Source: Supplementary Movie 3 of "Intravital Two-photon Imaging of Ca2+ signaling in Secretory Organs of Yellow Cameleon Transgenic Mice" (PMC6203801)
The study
The authors use transgenic mice expressing the calcium sensor YC3.60 (driven by CAG-Cre) and two-photon microscopy to follow intracellular calcium in pancreas, salivary gland and lacrimal gland, in dissected organs and in living animals.

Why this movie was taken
It is part of testing the sensor in dissected, perfused organs. The supplement lists it as pancreatic acinar cells given the calcium ionophore ionomycin (10 µM, applied for 4 min); the word "Ionomycin" appears in the frames. One panel shows the YFP/CFP (FRET) ratio in pseudo-colour, from 0.9 (black/dark blue) to 1.8 (dark red); a higher ratio reports higher calcium. The scale bar appears to read 50 µm; the small clock is hard to read. Stated acquisition is about one frame per 500 ms for acinar cells, or one per second for lobes and other glands, for 8 min. Unsure: the wide field and display style also fit the lobe or another gland.

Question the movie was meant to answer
Does the FRET ratio change when ionomycin is applied, and if so when, where in the tissue, and for how long?

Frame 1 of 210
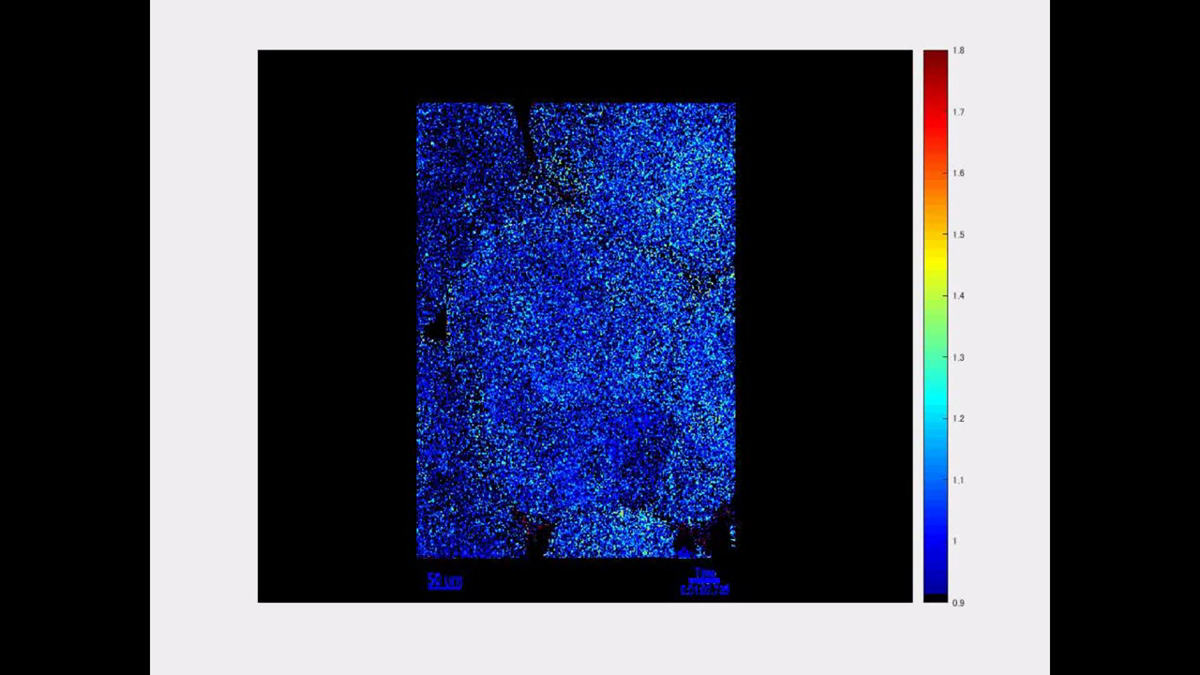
The gland is at rest, with its secretory cells holding cytosolic calcium low: cell groups average a YC3.60 ratio of about 0.92 to 1.05 and none stands out as active. This sits close to the 0.9 floor of the display, so still lower resting values would be hidden. The tissue is probably pancreas, where acinar cells pack into acini and lobules, store digestive enzymes in apical granules and release them into small ducts. By the scale bar the large rounded unit in the middle is nearly 0.3 mm across, which fits a lobule of many acini rather than one acinus. Dark clefts dividing the sheet are probably connective-tissue septa or spaces between lobules, though single acini cannot be resolved and another gland remains possible.

In acinar cells generally, SERCA pumps load calcium into the ER and plasma-membrane pumps expel it, keeping the cytosol near 100 nM. Acetylcholine or cholecystokinin normally raises it through IP3-driven ER release, which triggers exocytosis and fluid secretion. In YC3.60, calcium-bound calmodulin folds onto M13, bringing CFP and YFP together and raising the ratio.

Ionomycin will bypass the receptors. In other cells it inserts preferentially into ER membranes and empties the stores, and the emptied stores then open store-operated entry channels [PMC5430212], so it tests whether the sensor responds throughout the tissue. No ionomycin label is shown yet, so this serves as the baseline. The slightly higher ratio on one side may reflect real resting differences or uneven signal; scattered high pixels, especially along clefts, are best read as ratio noise where fluorescence is weak.

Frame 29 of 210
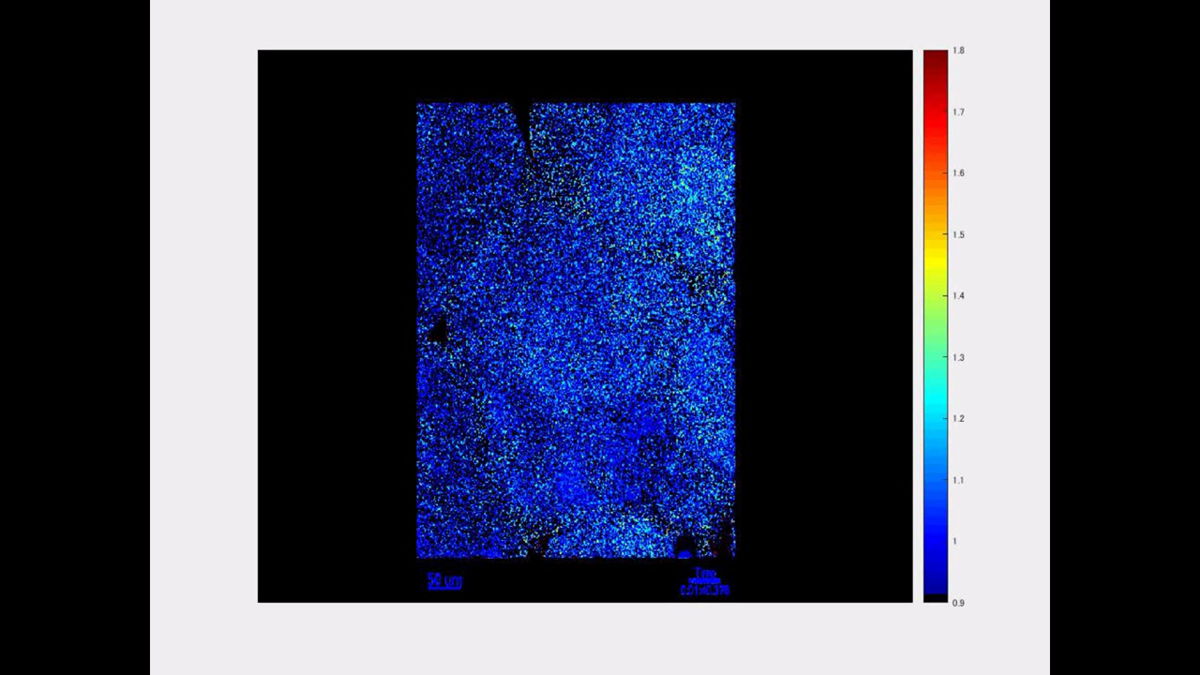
The gland stays at rest, its cells keeping cytosolic calcium low while no ionomycin label has appeared. The YC3.60 ratio averaged over the tissue is flat at about 0.98, with no wave crossing it and no broad rise. Pumping and leak are therefore probably close to balance, and neither perfusion nor the laser is visibly provoking a widespread response. Brief or apical-only calcium spikes in single cells could still be lost in the pixel noise or fall between images, which are about 6 s apart by the clock.

The somewhat higher ratio on one side persists throughout, so it is a standing difference rather than a passing calcium wave. One patch there is slightly higher in the latest image, locally about 1.1, but it barely exceeds its own earlier flicker and needs to persist before it counts as a response. The clefts around the small rounded lobule at the lower edge narrow steadily while the tissue shifts by a few micrometres, so the tissue has probably settled; nothing here indicates secretion or contraction.

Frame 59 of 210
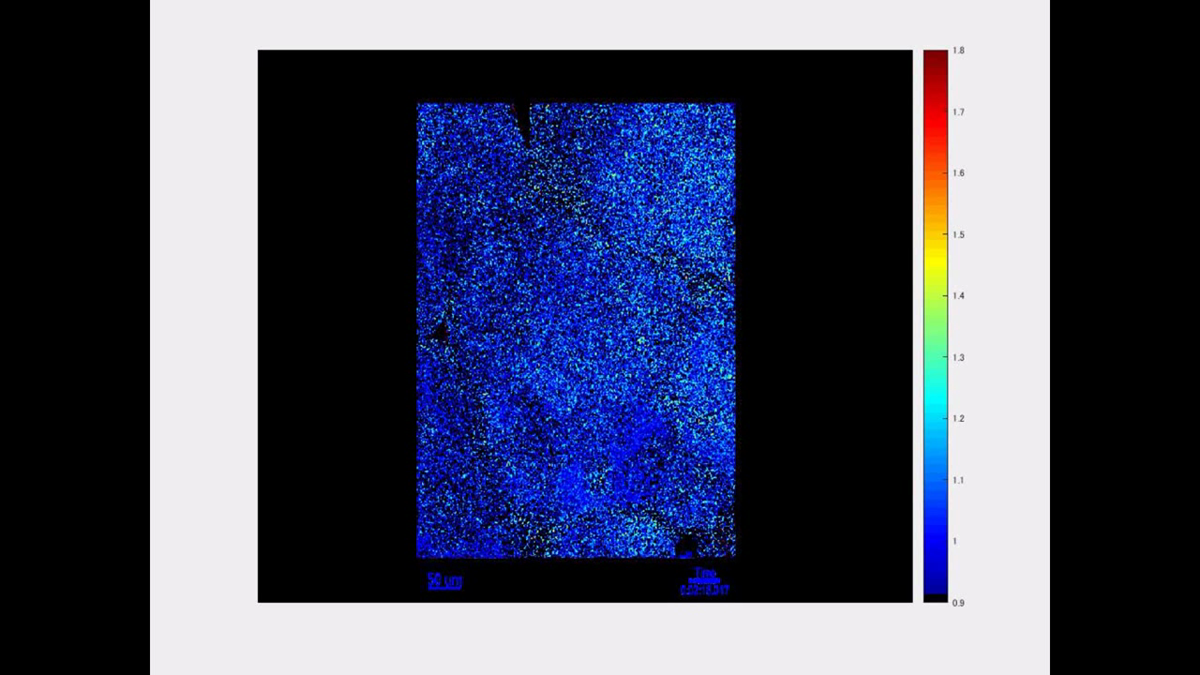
The gland remains at rest, its cells still holding cytosolic calcium low, and no ionomycin label has appeared. The YC3.60 ratio averaged over the tissue stays at about 0.98, with no sustained rise, spreading wave or recruitment of neighbouring lobules, so the baseline is steady enough that a later tissue-wide rise would be easy to recognise.

The patch flagged earlier fades, rises locally to about 1.15 near the middle of the interval and is back at its usual level by the end, so it does not qualify as a sustained response. The cells around it do not follow, and it fluctuates about three times as much as they do. That leaves a small spontaneous calcium transient in this group possible, lasting roughly 6 to 12 s, though local movement or ratio noise could produce the same thing.

Some cell groups in the lower tissue hold a smoother ratio of about 0.95 to 1.0 throughout. They probably carry more sensor or lie better in focus, giving a cleaner reading of resting calcium. The gap beside the lower lobule keeps narrowing until it is closed, and the tissue has moved by about 7 µm since the start, which supports gradual settling.

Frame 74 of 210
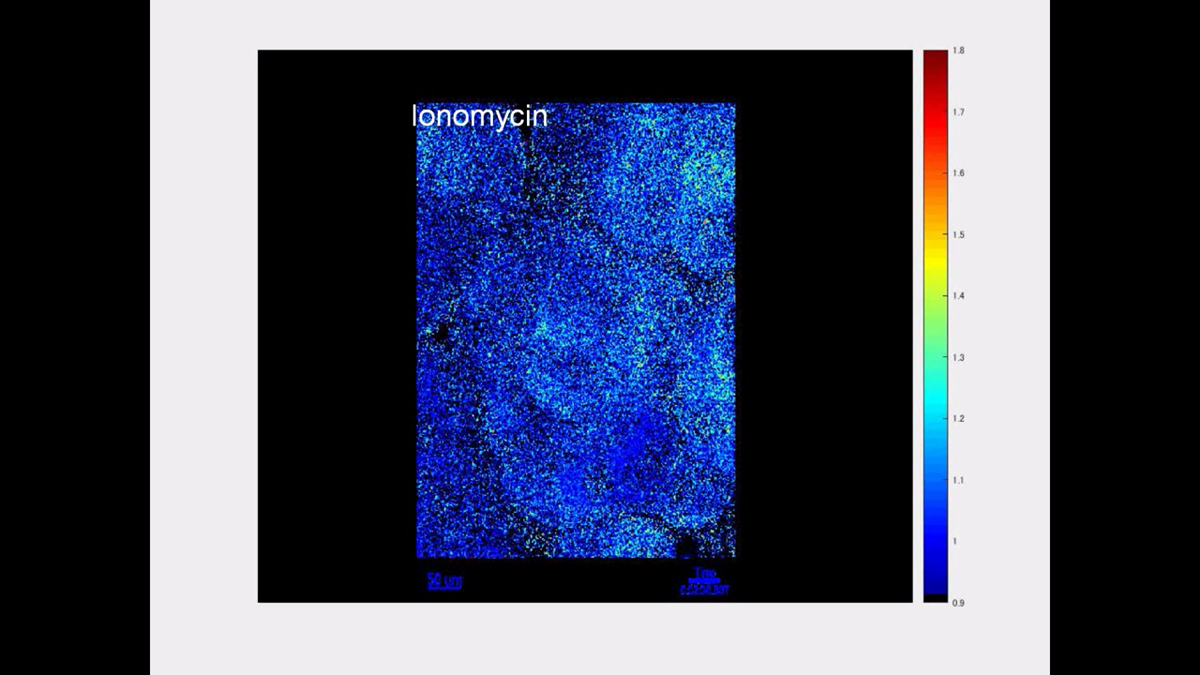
Cytosolic calcium has begun to climb in parts of the gland as ionomycin arrives. The label appears at 2:31 on the clock. In the last image before it a few cell groups are already above baseline by a few hundredths, so drug may have arrived within seconds of the mark or the focus may have shifted slightly. Two images later about half the tissue is up. The rise is small and patchy: the cell groups on the side that already read higher average about 1.1 to 1.15, and weaker gains, to about 1.02 to 1.08, emerge in the central tissue and near the opposite upper corner. Unlike the earlier flicker, it builds in several places at once.

Ionomycin is probably partitioning into membranes cell by cell and emptying the ER faster than the pumps can clear the calcium. In other cells the emptied stores then open store-operated channels, which carry much of the external calcium in [PMC5430212]. Uneven drug penetration would explain the scattered onset better than a wave passed between cells, since no front is visible.

The smooth group in the lower tissue has barely changed. Drug may not have reached it, but its signal could also be saturated or autofluorescent, so my earlier "cleaner reading" is now less certain.

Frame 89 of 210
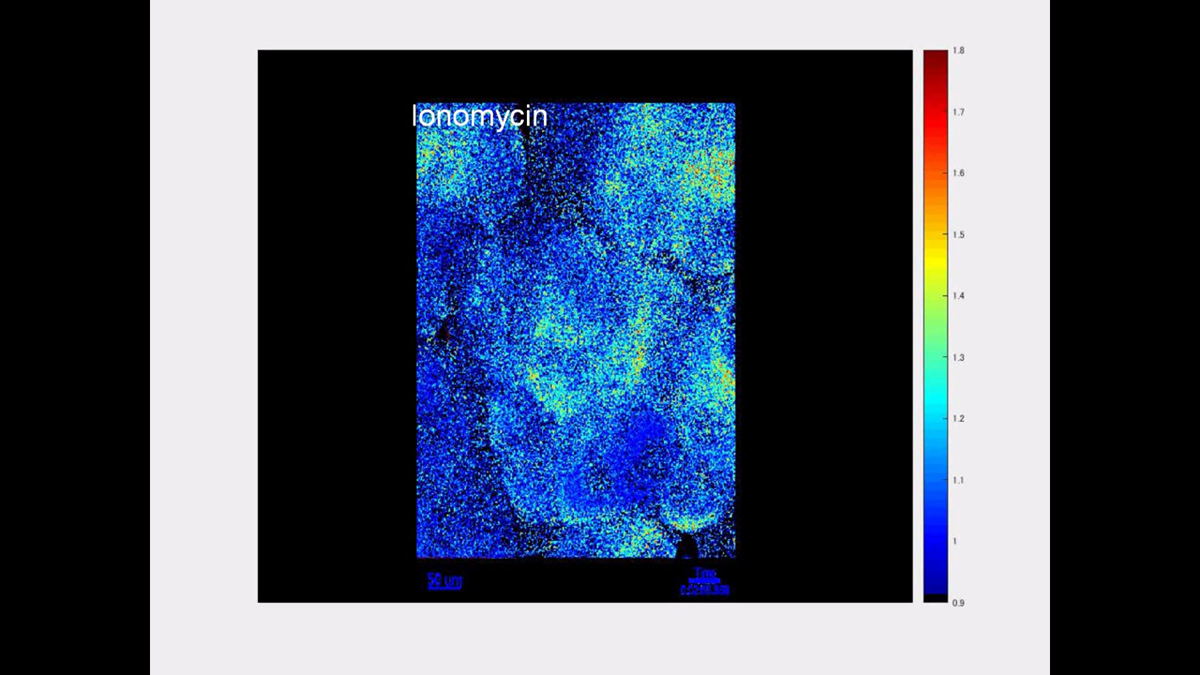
Calcium is now climbing steadily across much of the gland, as expected if ionomycin delivers it to the cytosol faster than SERCA and plasma-membrane pumps can remove it. Averaged over the field, the YC3.60 ratio is gaining about 0.2 per minute. It reaches about 1.25 to 1.35 in the groups that responded first, while the central patches and opposite upper corner average about 1.15 to 1.25. This sustained gain in separate places makes a focus shift an unlikely main cause.

The early patches intensify and broaden where they are, with no travelling front, which favours local drug entry over a signal relayed between cells. The rounded lower lobule brightens mainly along its cleft-facing rim, perhaps because drug reaches exposed cells first, although central groups away from obvious clefts rise too. Cell depth, store content or sensor level could also set these differences.

The smooth lower group has gained only about 0.03 beside strongly responding tissue, strengthening the suspicion that it reports calcium poorly, though poor drug access is still possible. Tissue along the lower flank opposite the strongest responders has changed little.

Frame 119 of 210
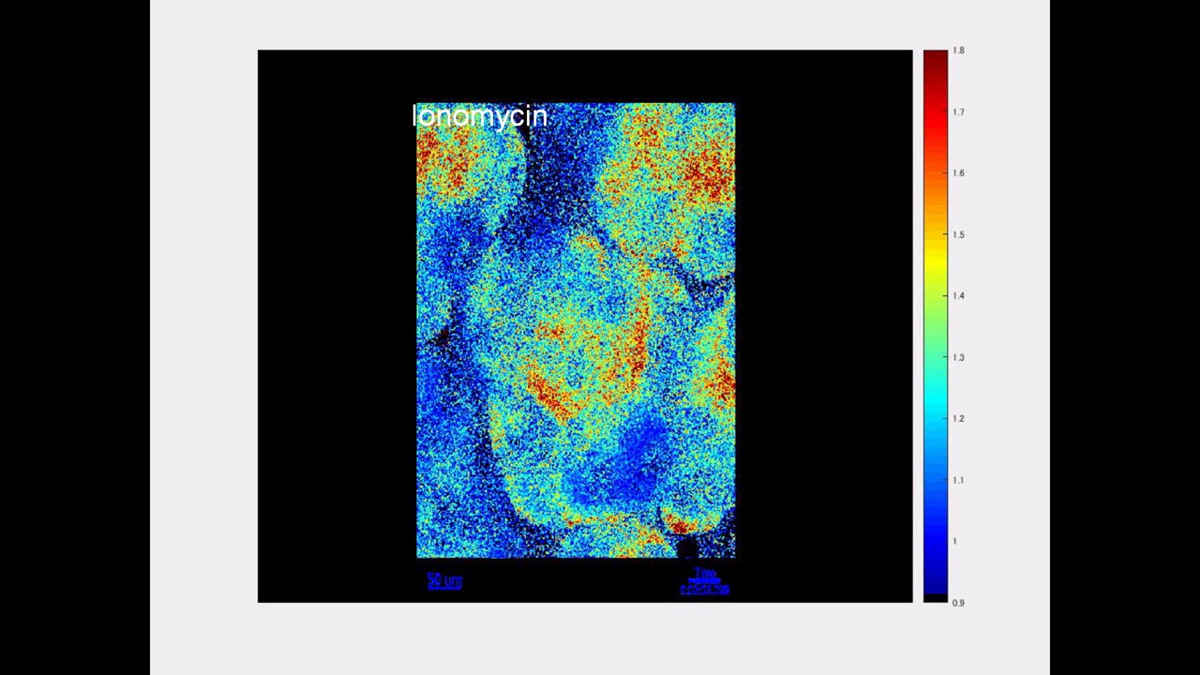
Calcium keeps accumulating throughout most of the gland, with little sign yet that pumps are catching up. The YC3.60 ratio climbs steadily to averages of about 1.45 to 1.6, with local peaks near 1.65, in both upper cell groups, two bands in the central lobule and the exposed rim of the small lower lobule. Surrounding tissue rises to about 1.2 to 1.4. No group oscillates or recovers, unlike typical receptor-driven spiking, so sustained ionophore-driven store emptying and calcium entry fit best. The highest ratios may approach sensor saturation and understate further calcium gains.

The lower flank that had changed little now rises modestly, to about 1.05 to 1.2, so at least part of it was delayed or weaker rather than unresponsive. Early responders remain the strongest, consistent with uneven drug access, though sensor level and depth could contribute.

The margins of the smooth lower group shrink as tissue around it responds, and its core also creeps up, from about 0.95 at rest to 1.04. It therefore probably does contain sensor that reports calcium, with poor drug access or a partly masked signal holding it back, although light blurred in from its neighbours could contribute to so small a gain.

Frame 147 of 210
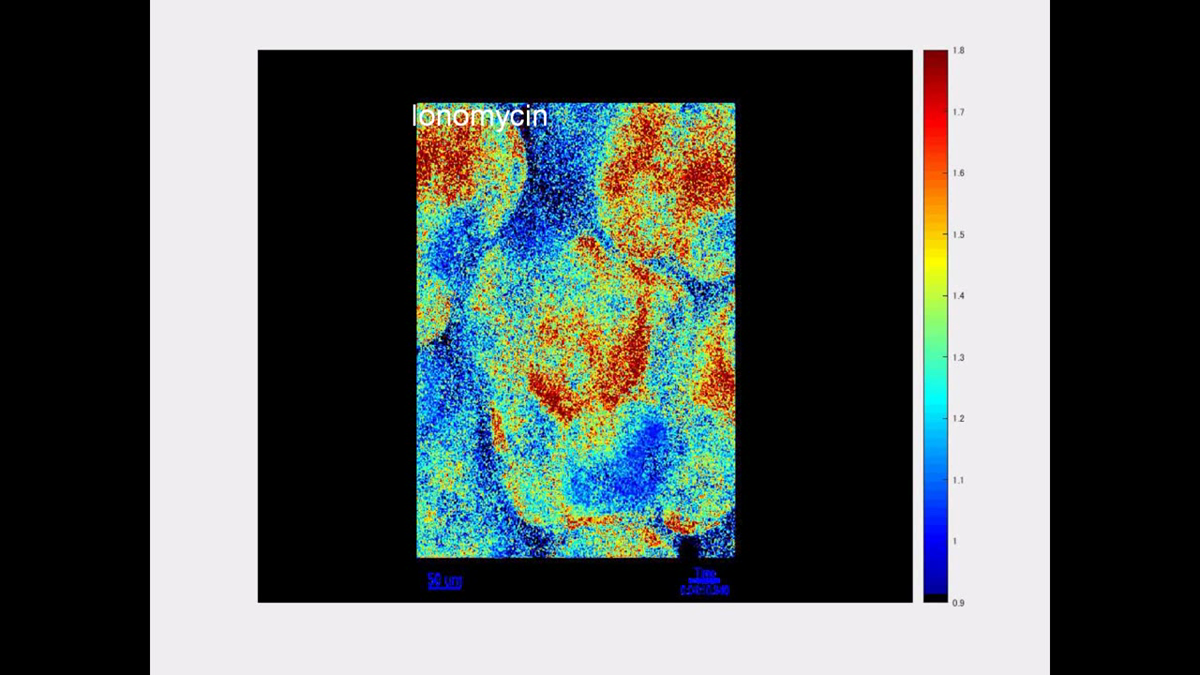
Calcium is still accumulating across the gland, with influx and store release outpacing the pumps and no cell group recovering, though the field-wide gain has slowed to about 0.14 per minute. The YC3.60 ratio averages about 1.6 to 1.7 in the cores of both upper groups and in the central bands, which broaden toward each other as the cells between them rise. These groups were therefore not yet saturated in the last note, but many of their pixels now reach the 1.8 top of the display scale, so part of the slowing there, and any further gain, would be hidden.

Later responders are catching up. The lower flank reaches about 1.1 to 1.35, a small rounded lobule above it averages about 1.35, and a strip of cells along the central lobule's cleft rises sharply to about 1.5. Slow, uneven ionophore loading still fits best, although sensor level and depth may also set these differences.

The smooth lower group shrinks further, and part of it rises to about 1.15. Its core keeps creeping up as well, to about 1.07, which makes pure autofluorescence less likely; weak drug access or a partly masked signal could explain why it lags so far behind.

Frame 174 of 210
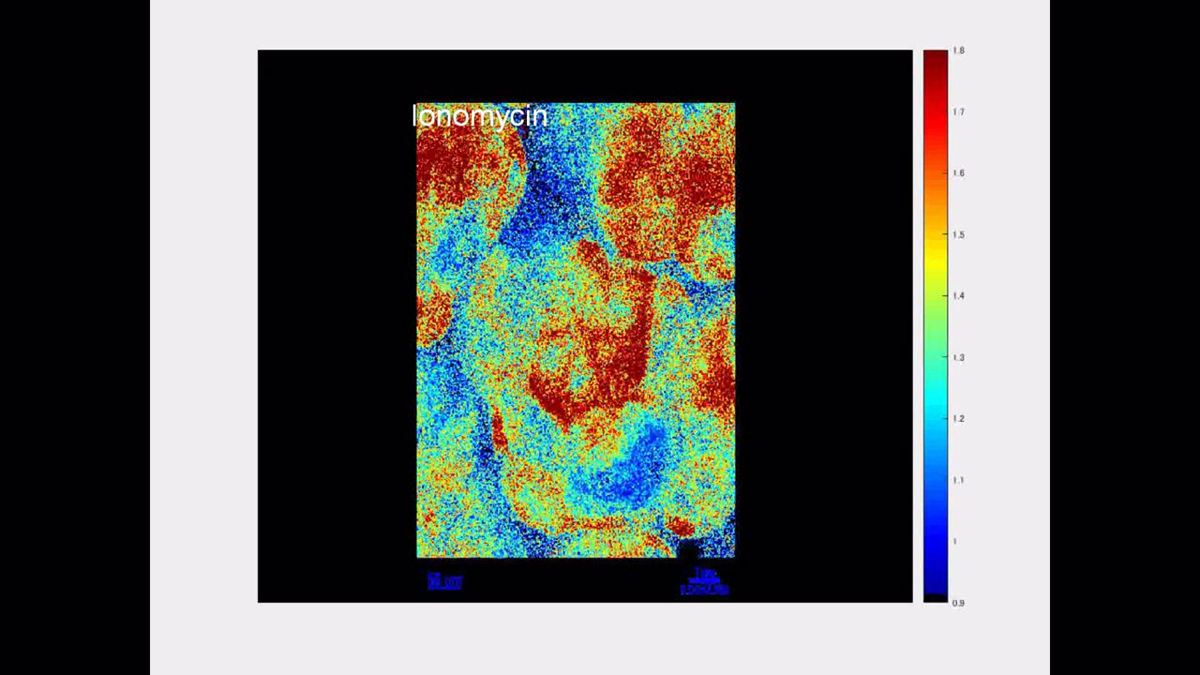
Calcium is still accumulating late in the ionomycin exposure, and no cell group falls back, but the climb is slowing, to about 0.1 per minute across the field. The slowing also appears in cells well below the display limit, such as the lower flank and the body of the lower lobule, so it is not only a scale effect; removal may be catching up with supply, or the sensor may be flattening. The cores of the upper groups now average a YC3.60 ratio near 1.7, with most pixels at the 1.8 ceiling, while the groups as wholes average about 1.6. The bands of the central lobule have joined into one broad high-calcium region. A small patch of cells inside it lags near 1.3, so neighbours still differ, probably in drug loading, sensor level or depth.

The slower tissue keeps closing the gap: the small rounded lobule beside the cleft climbs from about 1.35 to nearly 1.6, and the lower flank reaches about 1.2 to 1.4. These gradual rises in place fit continued ionophore loading better than a relayed wave.

The smooth lower group narrows to a crescent, and its core continues its slow rise, to about 1.1. That further weakens the idea of a wholly saturated or autofluorescent core; delayed drug access or a partly masked sensor signal fits better.

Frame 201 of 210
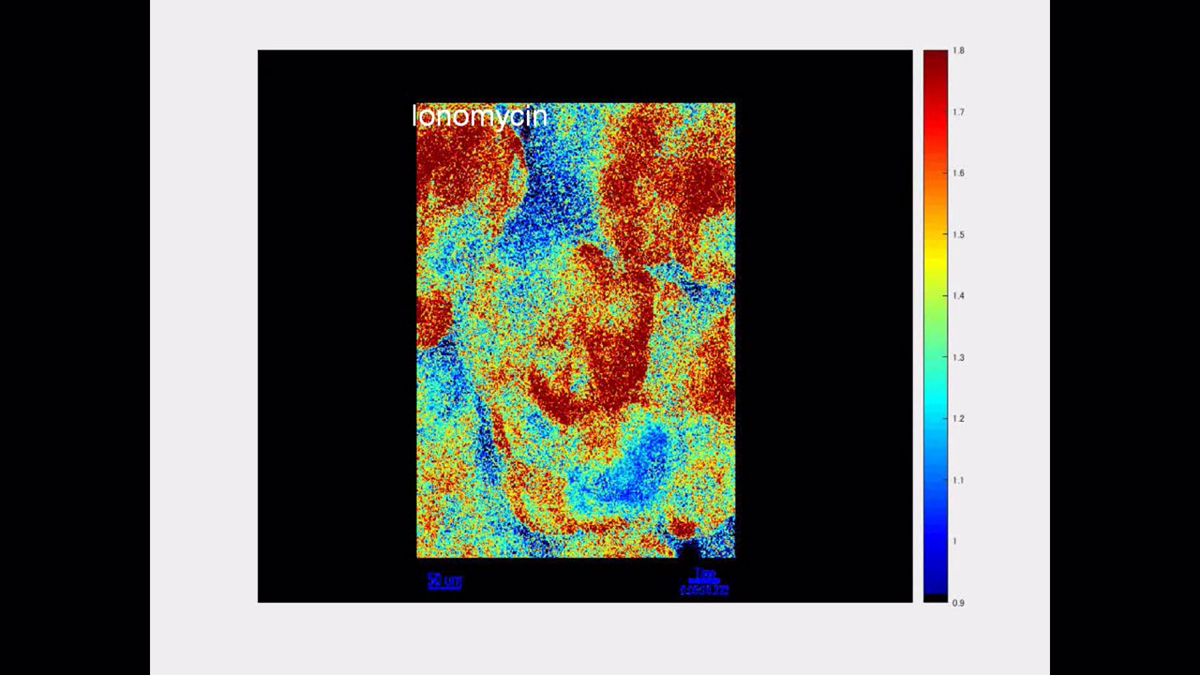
Calcium stays high and is still creeping upward under ionomycin, more slowly than before, with no cell group recovering. The cores of the two upper groups and of the central lobule's broad region sit at the YC3.60 display ceiling, so a true plateau there would look the same as a further rise. The slower tissue shows that loading continues: the small rounded lobule beside the cleft averages nearly 1.7, up from 1.57, and most of the lower flank reaches about 1.4 to 1.5, its upper part about 1.25. Calcium entry and store release therefore probably still exceed pumping in these cells, though by a shrinking margin.

The lagging patch inside the central lobule shrinks but persists, and the smooth crescent brightens only to about 1.1 to 1.15, so neighbouring cells remain unequal even late in the exposure. Drug access, sensor level or masked signal could each explain this. Slow CFP bleaching could also raise the ratio, but the flat baseline before ionomycin argues against it as the main cause. With the label still on, reversibility remains untested.

